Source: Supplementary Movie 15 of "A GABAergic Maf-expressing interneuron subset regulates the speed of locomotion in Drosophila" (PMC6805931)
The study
The authors map the nerve cord neurons that express the Maf transcription factor Traffic Jam (TJ), divide them by neurotransmitter, and activate each group in freely moving larvae to test its part in locomotion.

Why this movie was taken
It shows one third-instar larva carrying TJ-Flp, LexAop>Stop>dTrpA1 and Gad1-LexA. The heat-activated channel TrpA1 is expressed only in neurons that are both TJ+ and GABAergic (eight interneurons per hemisegment). Warming to about 31 °C activates them; 23 °C is the resting temperature. Movie 14 is the control without the Gad1-LexA driver, at 23 °C and 31 °C. The caption does not say whether this movie includes both temperatures. The view is greyscale, with a pale larva on a dark background and no fluorescent marker. In the manual assay, larvae were placed on grape juice agar and watched for 30 s under a binocular microscope. No clock or scale bar is visible in the two frames supplied; frame interval and scale are not stated.

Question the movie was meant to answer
How does the larva move and hold its body when these neurons are activated?

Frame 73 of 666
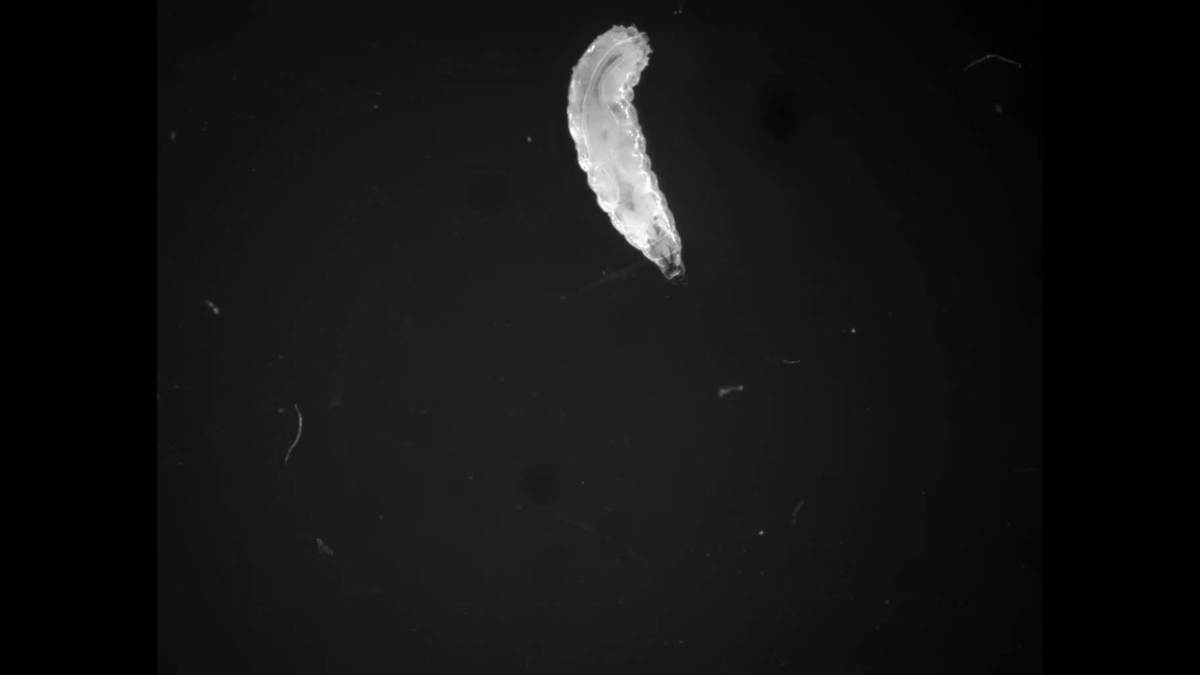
The larva crawls by passing waves of muscle contraction from one body segment to the next. Motor neurons in the ventral nerve cord drive the body-wall muscles, which squeeze a fluid-filled body, while interneurons set the timing within segments, between segments and between left and right sides. In this circuit, GABAergic interneurons generally inhibit their targets, helping to end each contraction, pace the wave and balance opposing muscles. Here TrpA1 is confined to the eight TJ+ GABAergic interneurons per hemisegment. The title card that opens the movie gives this genotype at 23 °C, where the channel should be largely closed, so this section is the resting baseline. Warming should open the channel, depolarise these cells and keep them releasing GABA.

The larva is intact and is bent at one end. The tapered end, with dark structures that are probably the mouth hooks and their skeleton, looks like the head, so the curl lies in the posterior abdomen. Segmental folds crowd the inside of the bend while the outer wall is smoothly arched, which suggests unequal shortening of the two sides. At 23 °C that is more likely an ordinary turn, or a twist of the body, than an effect of TrpA1. One frame cannot separate these, nor show whether a wave is travelling.

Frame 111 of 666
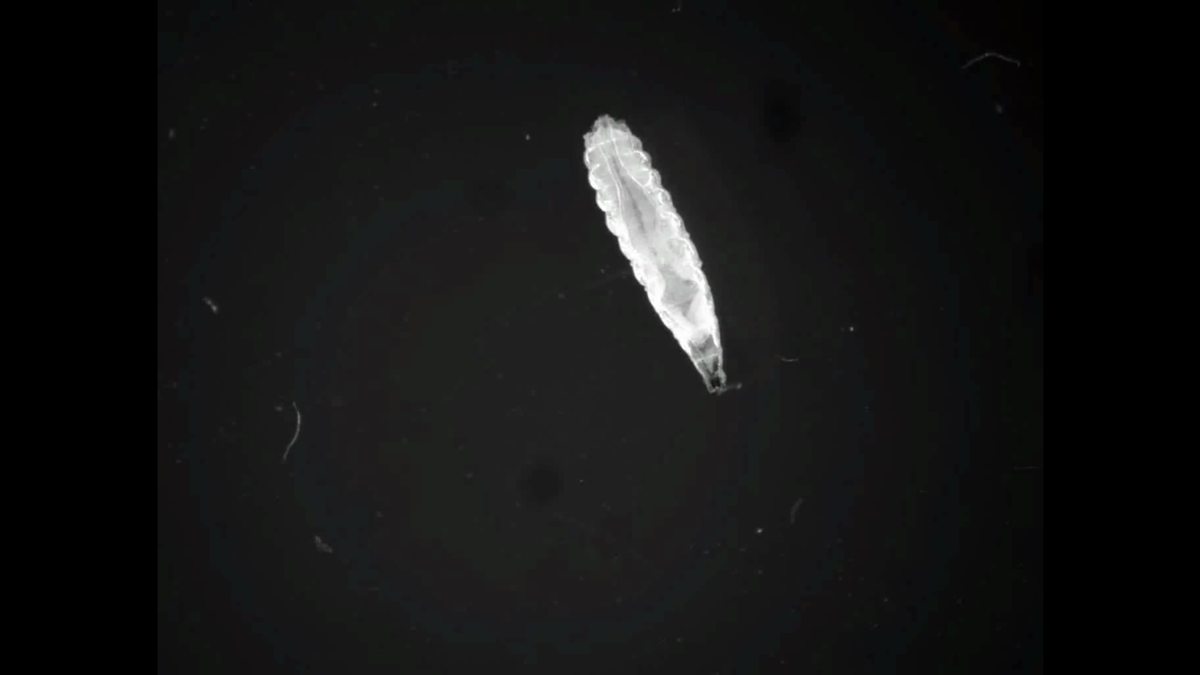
The larva is crawling forward by peristalsis, so its segmental circuits pass contraction along the body. The head reaches ahead while the tail stays put, the tail is then drawn up, and after a short pause head and tail advance again, giving about two strides. The body lengthens and shortens as hydrostatic pressure and segmental muscle contraction alternate. In the current frame, tight folds in the posterior abdomen suggest that a new wave is starting there, as in normal forward crawling.

The posterior curl straightens as the tail is pulled into line behind the head. It was therefore probably left from an earlier turn, with the rear following the head's path, rather than a fixed posture. Left and right sides now look similarly shortened, with no sustained bend or obvious roll.

At 23 °C the TJ+ GABAergic cells should not be driven by TrpA1, so these strides show how this animal crawls when those cells follow their own rhythm.

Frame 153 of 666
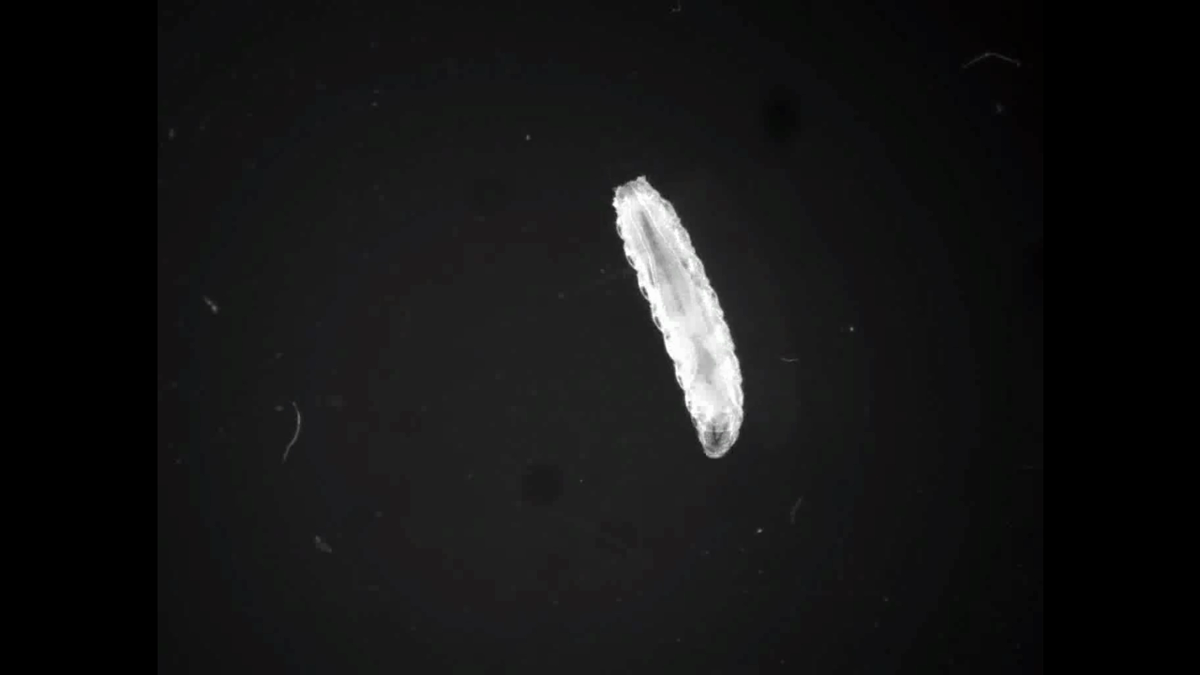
The larva completes a forward stride and appears to begin another, which supports the earlier guess that a wave was starting in the tail. At first the tail edges forward while the head stays planted; then tail and head advance quickly together, progress slows, and the tail moves up again. The tail leads here, so the head-first order in my last note does not hold for this stride.

The paired lines in the rear, probably the dorsal tracheal trunks, are wavy when the posterior segments are bunched and straighten as those segments relax and lengthen. Overall body length changes little, so shortening in some segments is largely offset by lengthening in others. In the current frame the head is blunt, probably because the front segments have telescoped inward as the wave reaches them.

The tracheal trunks stay uppermost, so the body is not rolling, and there is no sustained bend. The tail's advances come about 25 frames apart, a resting pace at 23 °C against which the effect of warming can be set.

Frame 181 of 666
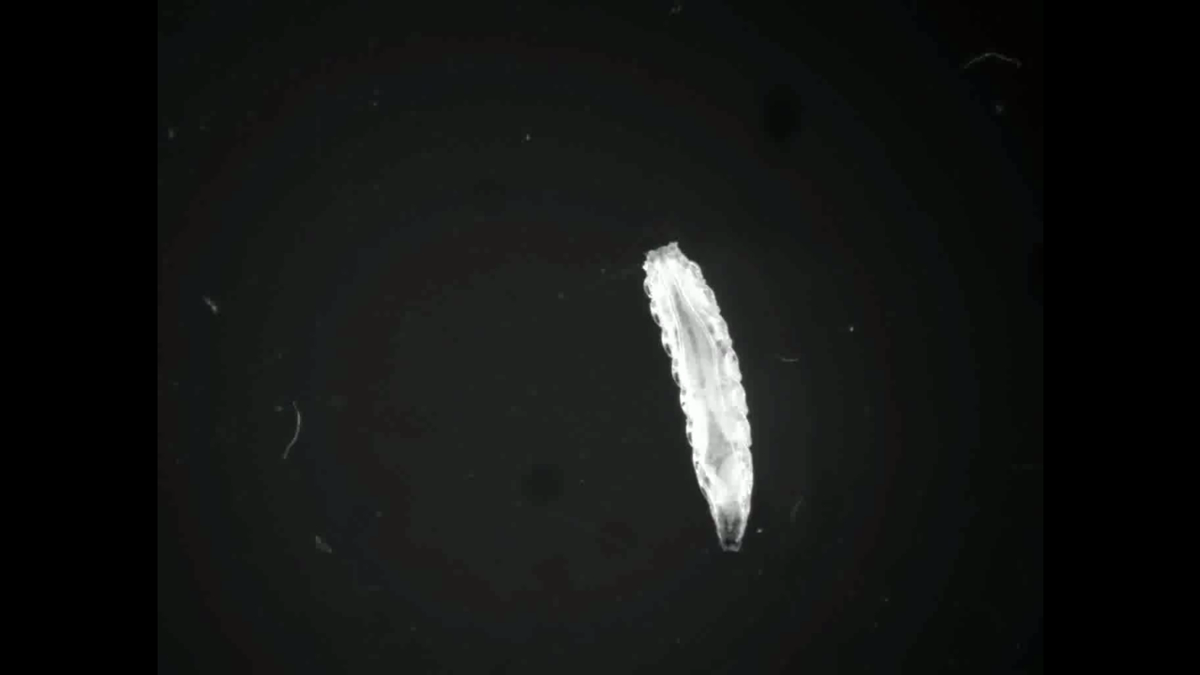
The larva keeps crawling by repeated forward waves, and the blunt head in my last note proves to be a brief phase of the stride. As the front segments relax, hydrostatic pressure from contraction further back probably pushes them out, so the head extends into a narrow cone. The tail moves up during the same push, so both ends advance almost together, and the tracheal trunks buckle as the posterior segments shorten and straighten as they lengthen again. Forward movement nearly stops while the head withdraws slightly, then head and tail advance again together, about 25 frames after the previous step. In the current frame the head is fully extended and the body longer than at the start.

Such joint movement of the two ends fits a short interval between waves: as one wave ends at the head, the next begins at the tail. The anterior segments alternate between shortening and release, and the body keeps a slight bend with no roll. This is the ordinary rhythm at 23 °C, with TrpA1 in the TJ+ GABAergic neurons expected to be closed.

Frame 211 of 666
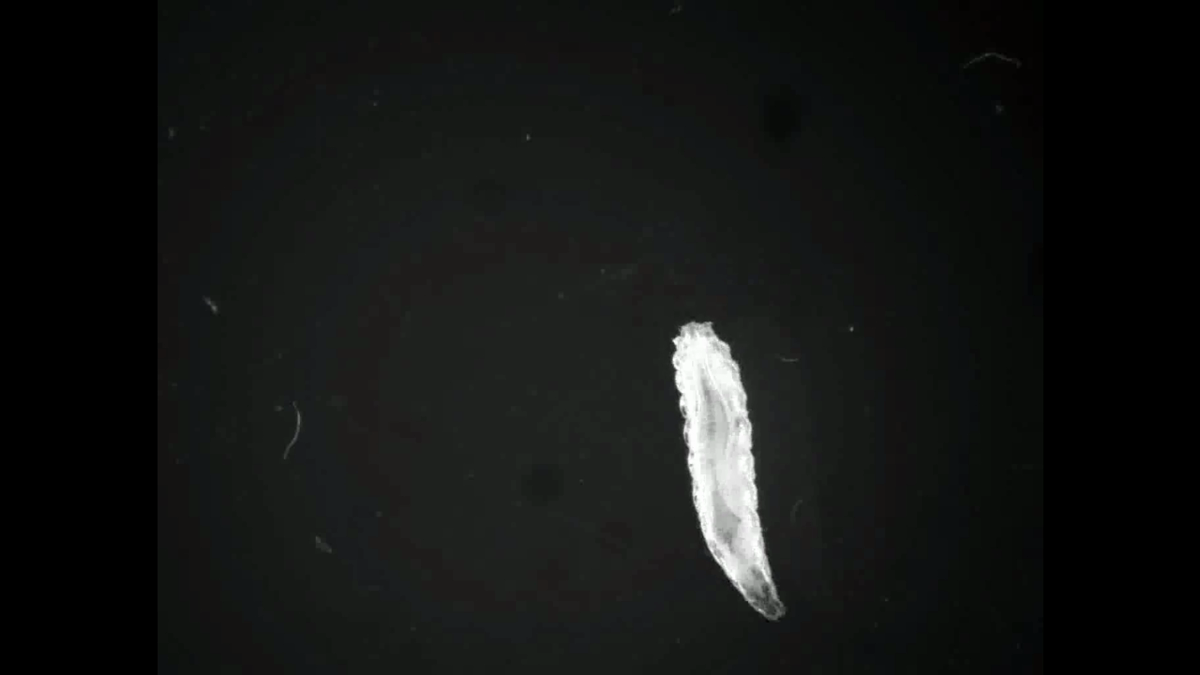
The larva makes another forward stride and begins to steer with its front segments. The tail moves up first while the head barely advances, shortening the body by about a tenth. Both ends then nearly stop before the head pushes out. This fits a wave of contraction passing forward from the tail, with the front released last. Tail and head then advance together, restoring most of the lost length, so a new wave has probably begun.

As the head extends, the anterior segments swing to the animal's left if the tracheal trunks are dorsal. The outer wall of the bend is stretched smooth, while the posterior body keeps nearly its old heading. In other larvae, such bends come from asymmetric contraction of some anterior segments (PMC3156121), and that probably applies here.

Symmetric shortening therefore gives way to a local asymmetry, without rolling. At 23 °C this is most simply ordinary steering, not a product of TrpA1 in the TJ+ GABAergic neurons.

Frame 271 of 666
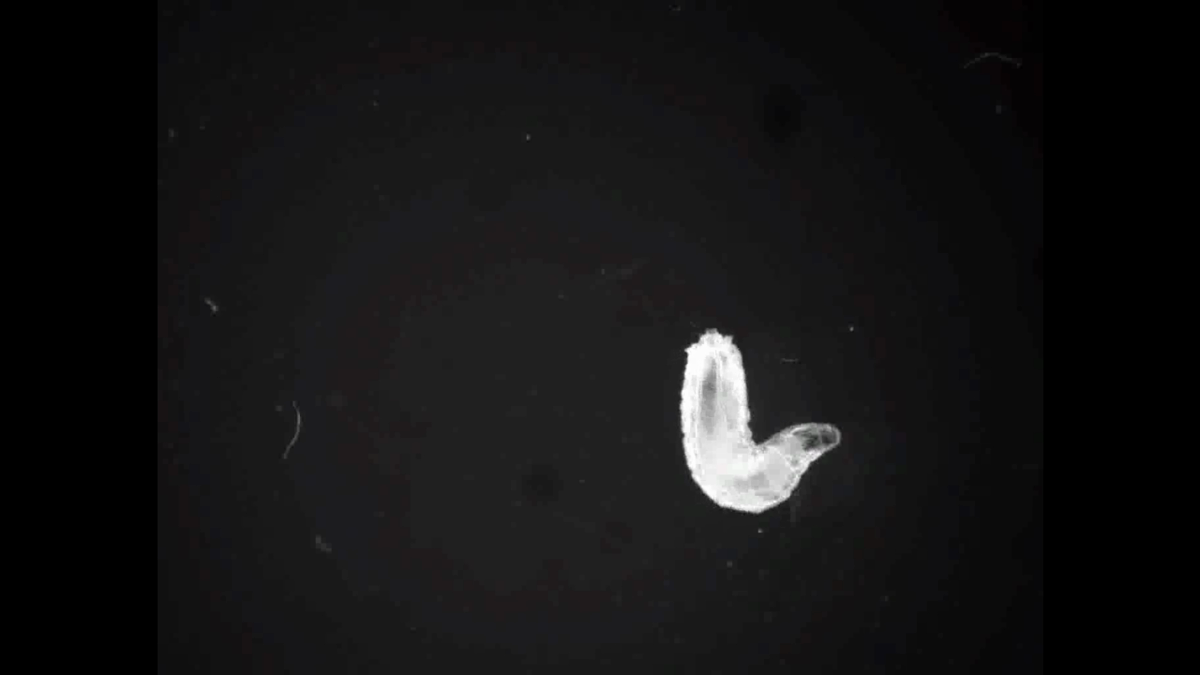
The larva stops travelling and switches to head sweeps, bending its front half first to one side and then to the other. After a slight advance, the tail stays planted, so the wave I expected brings little progress. If the tracheal trunks are dorsal, the head swings quickly to the animal's right, stretches further and holds. It then crosses quickly to the left, where the front segments are at first short and swollen before extending from a bend sharper than a right angle. The body ends about a fifth shorter than before.

One-sided contraction of the thoracic and anterior abdominal muscles, with release of the opposite side, probably drives each sweep. In other work on temperature responses, larvae pause forward movement and sweep the head until they pick a new direction, alternating this programme with peristalsis (PMC3156121).

The first leftward bend did not become a completed turn. The change of side argues against locked, one-sided contraction. At 23 °C this is best read as normal exploration, available to this genotype at rest.

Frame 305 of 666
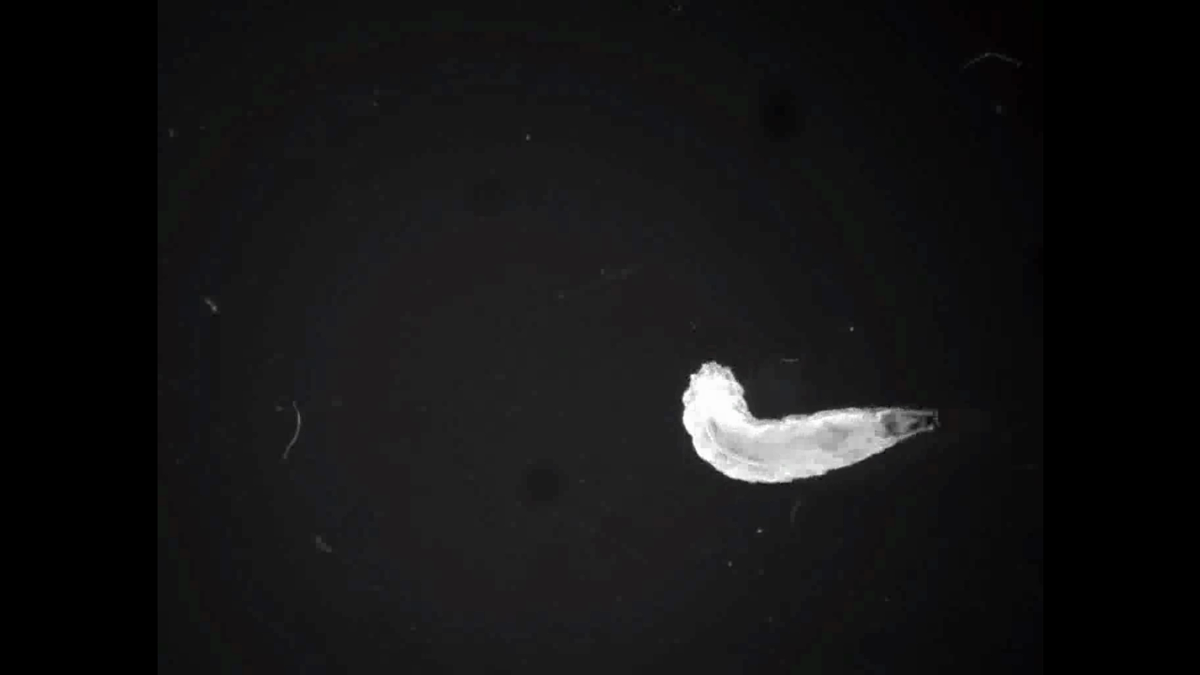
The larva ends its head sweeping and turns the last leftward cast into a new direction of travel. With the tail almost fixed, the front segments first extend quickly into a narrow cone, probably as their muscles relax and internal pressure pushes them out. The head tip then rounds briefly with little progress and extends again. Only then does the tail move clearly, and in the current frame the last segments are short, swollen and crowded while the front stays long. A forward wave has therefore probably restarted at the tail.

The bend opens and shifts back from mid-body to the posterior abdomen as the rear follows the head's path. This matches the curl in the first frame and supports reading that curl as the remnant of a turn. In other larvae too, peristaltic waves after a head sweep gradually bring the posterior segments into line with the head (PMC3156121).

Sweeping was thus a temporary switch, and the resting larva at 23 °C can still run the sequence of cast, turn and new wave.

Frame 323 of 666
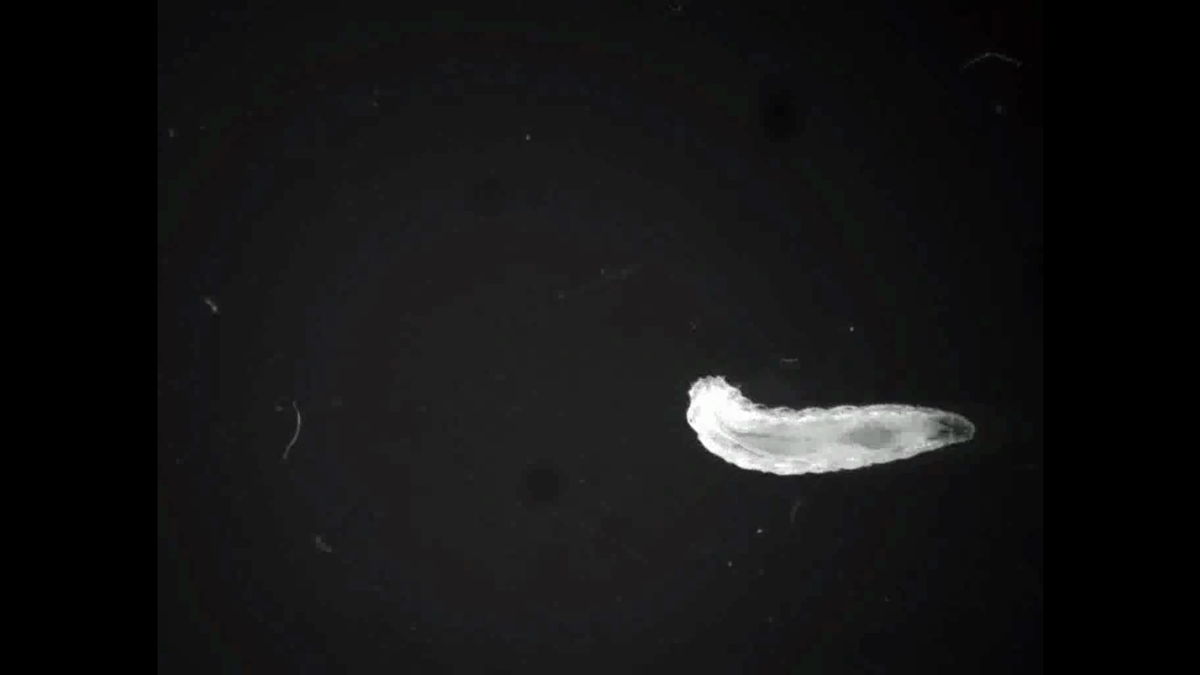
The larva carries the wave that began in its tail through to the head, confirming that forward peristalsis restarted after the turn. While the head stays planted and even draws back slightly, the crowded last segments lengthen, making the tracheal trunks easier to follow there. The mid-body then broadens and its folds deepen as contraction probably reaches it. The front goes blunt next, and only then does the head push out quickly by about a seventh of a body length, probably as its muscles relax and pressure from behind extends them. The tip narrows and then rounds again while still advancing, so brief rounding need not mean a stalled stride.

The tail creeps along the curve and the posterior bend opens further, again with no roll. Segments contract and release in sequence even while the rear is still curved, so at 23 °C, with the TJ+ GABAergic neurons not artificially driven, the circuit can restart and propagate a wave in a bent body.

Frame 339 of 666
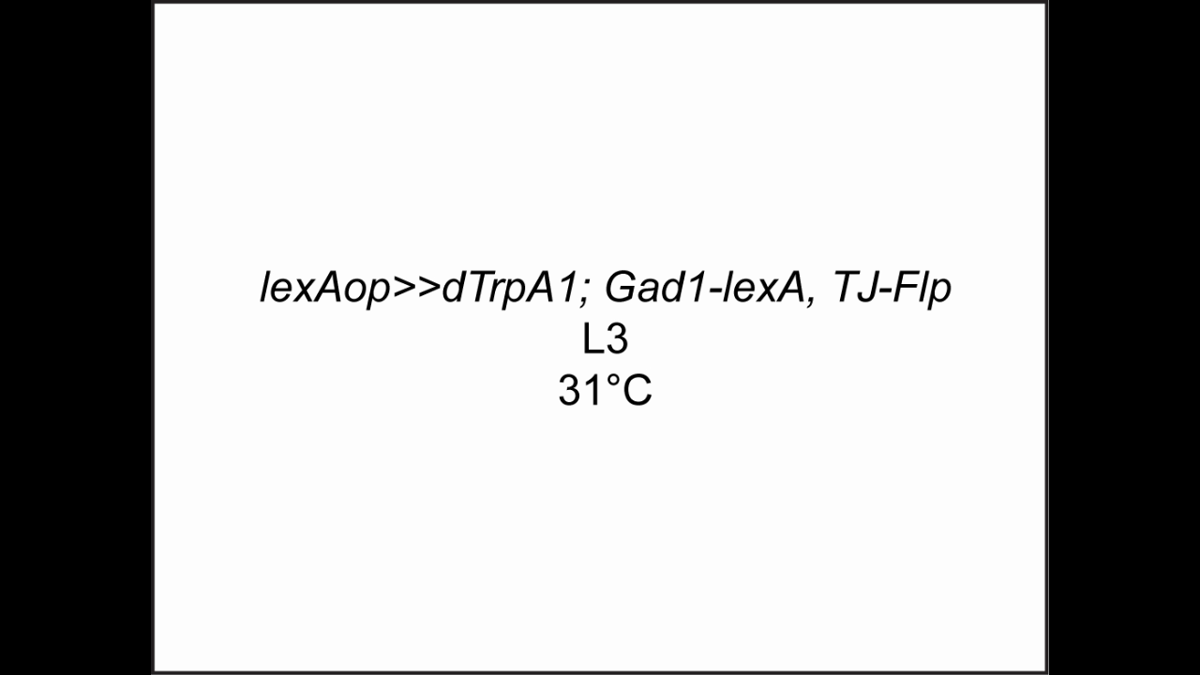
The movie now moves to the warm condition: a title card gives the same genotype, third instar and 31 °C. The larva is not visible, so there is no response to describe yet.

The crawling, head casts and turn seen so far belong to the 23 °C section, so they describe the animal at rest. There, forward strides recurred about every 25 frames with head and tail stepping forward nearly together, and this genotype could steer, cast its head and straighten.

In other work, dTrpA1 is largely closed near 23 °C and opens above the mid-twenties, letting in cations that depolarise the neuron. At 31 °C these interneurons should fire persistently rather than in phase with each wave, probably adding untimed GABA release. If so, waves might slow, fail, be delayed or lose their muscle balance. Heat itself also alters crawling: in Movie 14, the control larva without the Gad1 driver steps every 21 frames at 23 °C and every 13 at 31 °C. The question is therefore whether this larva also speeds up.

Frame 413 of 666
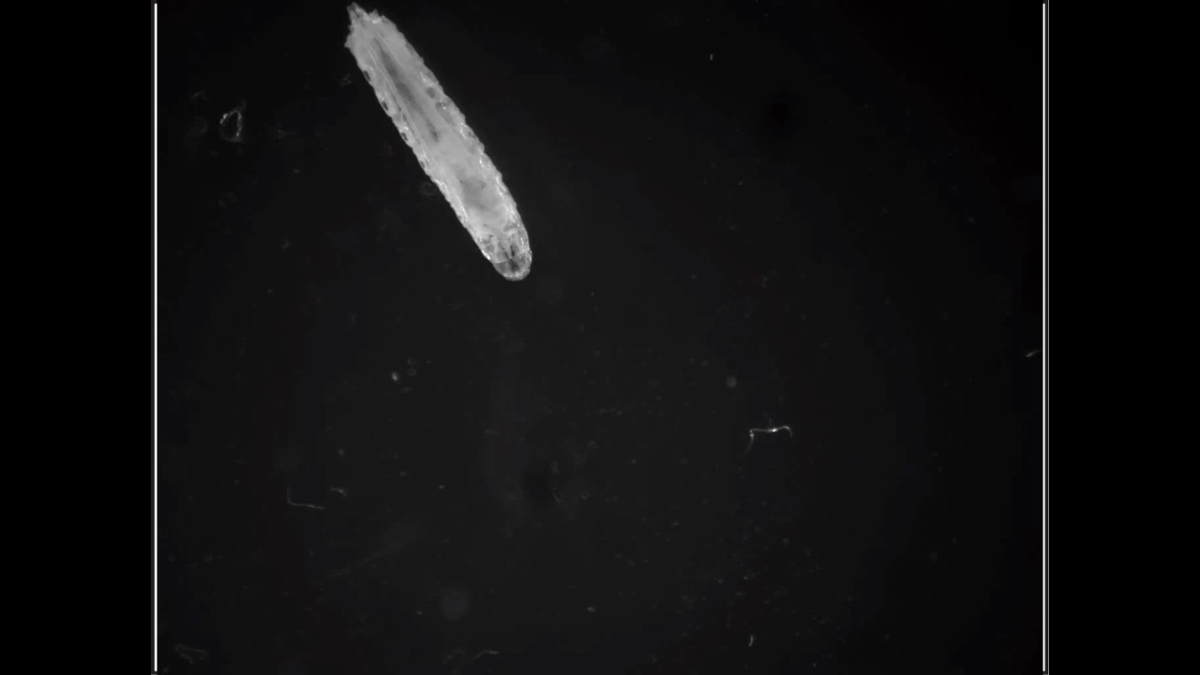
At 31 °C the larva holds an almost straight, extended posture. Activation should be opening TrpA1 in the TJ+ GABAergic interneurons, but this first warm view cannot show whether they have changed movement. The rounded end with dark mouthparts is the head, and the projecting posterior spiracles mark the tail. The head is blunt, probably because the front segments are partly drawn in, as also happened briefly within baseline strides.

Small folds run along both flanks, without the crowded posterior segments that marked the start of a wave at baseline. The tracheal trunks run nearly straight along the rear, so the body is not visibly twisted or tightly shortened there. This argues against strong contraction of the whole body or of one side at this moment.

A pause, a slowed stride, persistent inhibition of motor output or an ordinary phase of crawling could all look like this. Whether the posture persists and waves still pass will separate them.

